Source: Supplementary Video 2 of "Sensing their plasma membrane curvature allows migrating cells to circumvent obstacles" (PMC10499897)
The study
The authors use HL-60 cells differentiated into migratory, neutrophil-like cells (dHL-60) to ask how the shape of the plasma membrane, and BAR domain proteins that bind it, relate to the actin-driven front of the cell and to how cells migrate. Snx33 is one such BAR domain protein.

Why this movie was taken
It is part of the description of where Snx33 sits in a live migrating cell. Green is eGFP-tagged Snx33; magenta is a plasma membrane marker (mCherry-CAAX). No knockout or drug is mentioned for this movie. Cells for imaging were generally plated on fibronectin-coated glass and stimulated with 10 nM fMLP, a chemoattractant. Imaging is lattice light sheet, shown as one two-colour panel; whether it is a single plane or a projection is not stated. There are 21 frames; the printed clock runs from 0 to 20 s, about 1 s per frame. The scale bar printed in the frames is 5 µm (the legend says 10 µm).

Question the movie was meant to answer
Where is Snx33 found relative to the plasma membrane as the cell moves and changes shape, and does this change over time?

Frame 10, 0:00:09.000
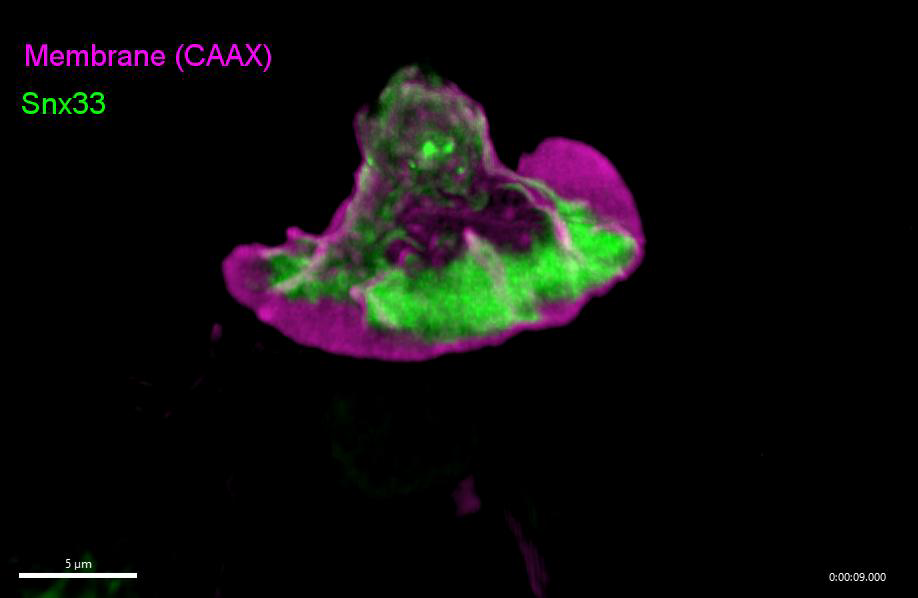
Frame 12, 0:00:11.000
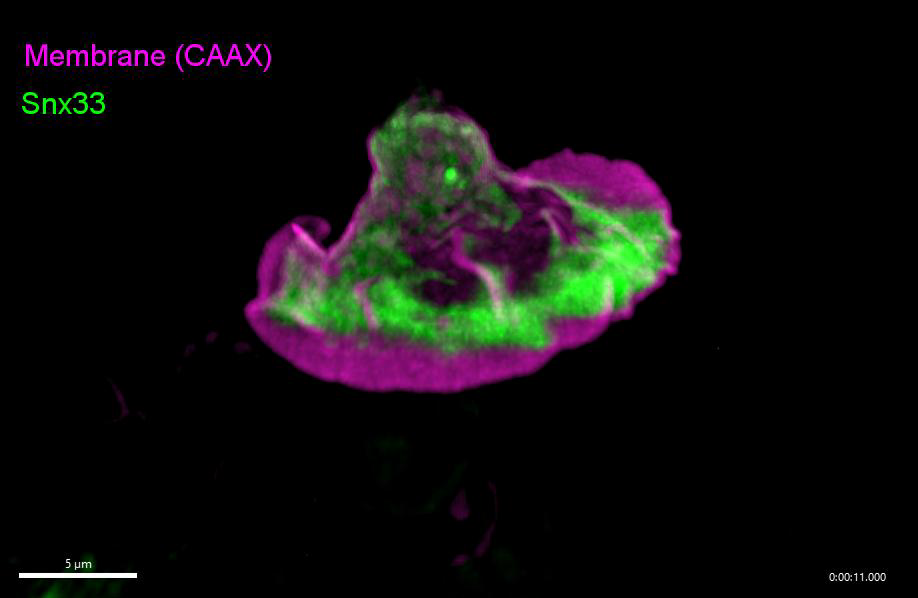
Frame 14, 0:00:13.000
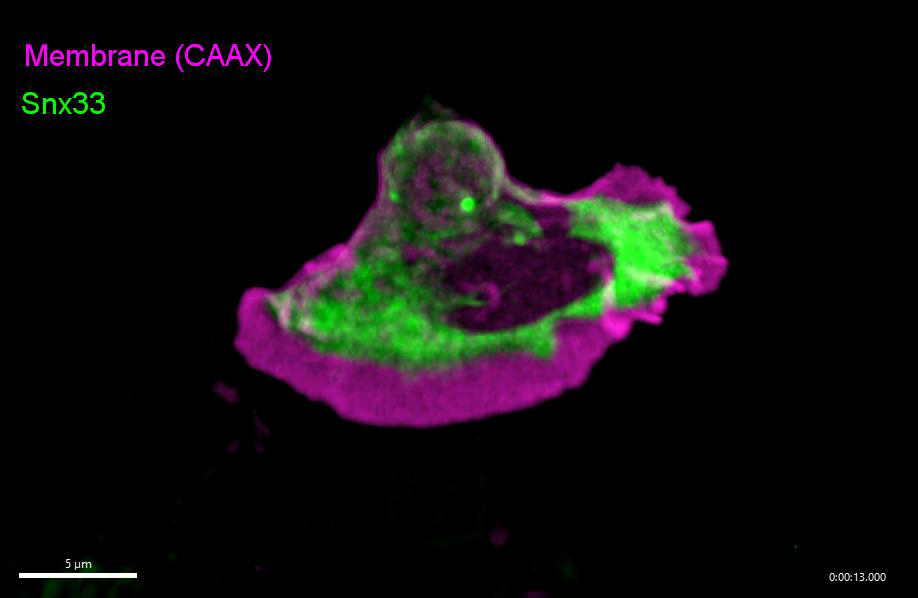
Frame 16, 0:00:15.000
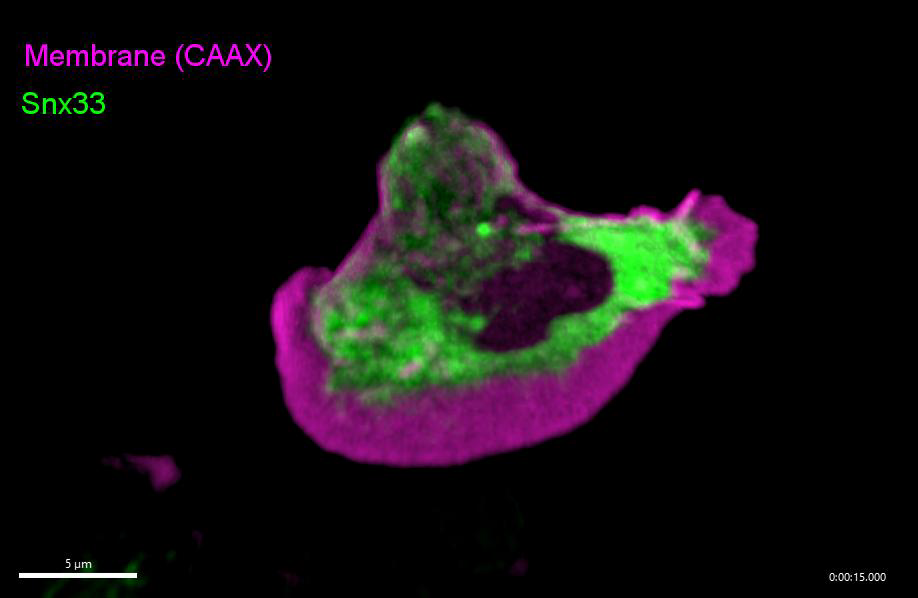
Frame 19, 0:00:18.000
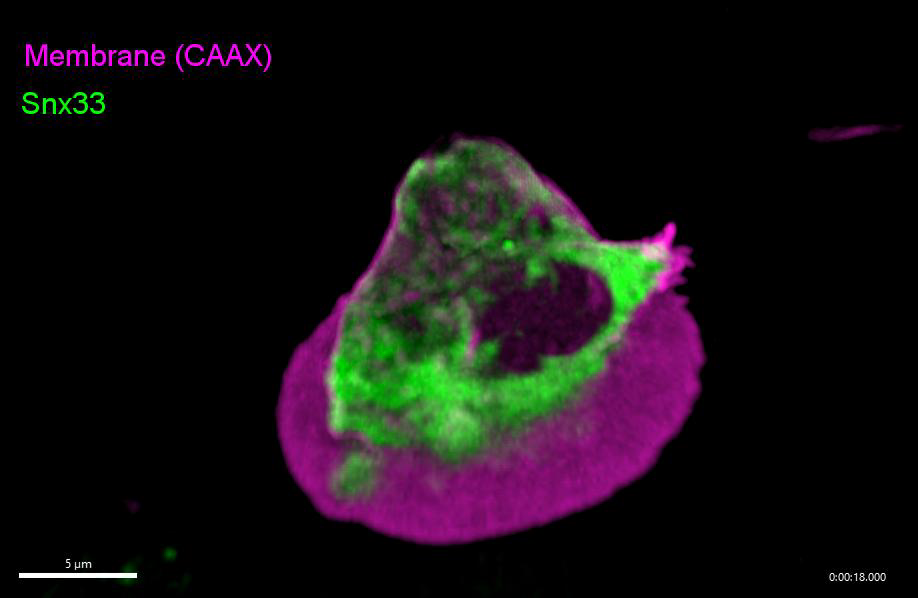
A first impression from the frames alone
The stretch of front where Snx33 comes closest to the edge is the one that later loses to the fan. Seen: from about 8 to 13 s Snx33 runs almost to the edge on one flank, while the central front keeps a widening CAAX-only margin. That flank first protrudes, then narrows and collapses into spikes by 18-20 s, while the fan with the broad Snx33-free margin takes over. Inference: local entry of Snx33 to the edge could mark, or help cause, a weakening front several seconds before it fails, as expected if Snx33 restrained actin assembly. Counter-evidence: the flank was still moving fast at 11 s and carried a CAAX-only lobe at 14-15 s, and this is one flank in one cell. Thickening of a failing front could give the same order of events.

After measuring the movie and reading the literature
Snx33 near the edge barely predicts which front collapses
In the single crawling immune-like cell filmed, the front tip that later collapsed did have Snx33 close to its edge, but a neighbouring stretch that looked the same became part of the winning front, so closeness alone did not reveal the loser until it was already slowing.

This is one event in one cell, and the decisive tests (more cells, a free fluorophore, thickness, WAVE2, knockout) cannot be run on these movies: none of the four others opened carries Snx33.

The cell reorganises its front. A broad fan grows at the bottom while the right flank stretches out, stalls and ends as spikes. The first reader proposed that Snx33 close to the edge marks the part that will fail.

For the flank tip against the central front, the picture is right. The tip's Snx33-free margin stays at the blur floor, 0.36-0.40 um, in frames 8-13, and the tip stops at frame 15. The future fan bottom widens its margin from 0.4 to 1.9 um between frames 9 and 13, at every threshold tried.

As a forecast it fails. The right side of the eventual fan was just as narrow in frames 8-12 and became part of the widest rim, so of two late-narrow arcs one lost and one won. Of narrow-margin edge points in frames 9, 10, 11 and 12, only 7 of 50, 5 of 48, 7 of 36 and 13 of 36 ended in the spikes. By frame 13 the count is 18 of 29, but the tip is already slowing. The flank's upper lobe had its widest Snx33-free area and was lost first. Snx33 did not newly enter the tip; the fan cleared around it.

Some results go the other way, and two of my own earlier claims needed narrowing. The wider margins of spike-bound points in frames 9-11 come from the upper lobe alone; the tip equals the fan at frames 9-10 and is lower from frame 11. I also cannot say that margin simply follows speed: tracked points show no clear time order, and margin widening correlates best with speed four frames later (0.44). Clearing of Snx33 before fast protrusion therefore remains possible, though the right fan sped up before it cleared.

My reading is that a wide margin shows where a broad flat sheet has formed, and a narrow margin is the front's default. That sheet thickness sets the boundary is inference, helped by a brighter membrane signal in the sheet and one published section.

The source paper reports Snx33 exclusion from the edge and its exchange with WAVE2 at cell contacts; its four main figures contain no margin-based forecast. Its supplementary figures were not available. Work on competing HL-60 fronts found no early predictor of the loser, in line with this result.

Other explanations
1. Snx33 at the edge marks or helps cause a weakening front (first reader). For: tip against fan bottom in f11-15; fates sorted from f13; margin widening leads speed by four frames (0.44); the paper shows Snx33 restraining the front and occupying contacts that lose WAVE2. Against: right fan equally narrow and wins; most narrow points in f9-12 end in the fan; no new Snx33 entry; wide-margin lobe lost first; partial correlation at most 0.14. About 0.12.

2. Margin is purely a record of past protrusion. For: angular-bin asymmetry. Against: tracked points are symmetric in time, and margin change leads speed. About 0.2; I withdraw the firmer version.

3. Curvature exclusion at the rim, as in the paper, without predictive role. For: Fig. 1k-m. Against as a full account: the free zone is up to 3.5 um deep over a flat sheet. Can coexist with the main reading; about 0.3 as contributor.

4. Thickening of a failing front brings cytosolic Snx33 outward. For: ruffles on the flank in f12-15. Against: margin already at its floor during fast protrusion. About 0.2 as contributor late on.

5. Display or imaging effect: plane or projection is unstated and the clock is unchecked, so 'seconds' are nominal. The event itself is real.

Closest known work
Nearest, PMC10499897 (source, opened): same protein and cell; Snx33 restrains the front and is found at contacts that lose WAVE2. Differs: contact-triggered or cell-averaged, no lagged margin measure. What would be left as new is only a spontaneous, within-front version with lead time, which this movie does not establish.

PMC10150694 (opened at passages): HL-60 fronts competing in forked channels; early asymmetries do not predict the loser, and the losing front keeps moving but slows before stalling. Same: competing fronts with little early predictor. Differs: no Snx33, many cells, actin/myosin/Cdc42 reporters.

PMC8942371 (opened at one search word): RhoA-GTP precedes retractions, Rac1-GTP precedes protrusions. Same kind of lag analysis; other molecules.

PMC4381785 (abstract opening only): ArhGAP44, a BAR protein at inward membrane deformations that limits filopodia initiation in neurons.

Searches 22-24 and 30-32 returned no paper on Snx33 edge proximity and local collapse.

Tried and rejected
Angular-sector kymographs: sectors mix flank and fan after f14, so edge points were tracked backward and forward instead. My first claim that margin follows speed was tested in both directions and withdrawn. My first claim that future losers had wider margins at f9-11 was split by flank part and spike box and narrowed to the upper lobe. Four Snx33 thresholds gave the same tip against fan order. Pooled correlations are not used as proof because points along one edge are not independent. The measure recovers a change that can be seen by eye (fan margin 0.4 to 3.4 um). Other movies lack Snx33.

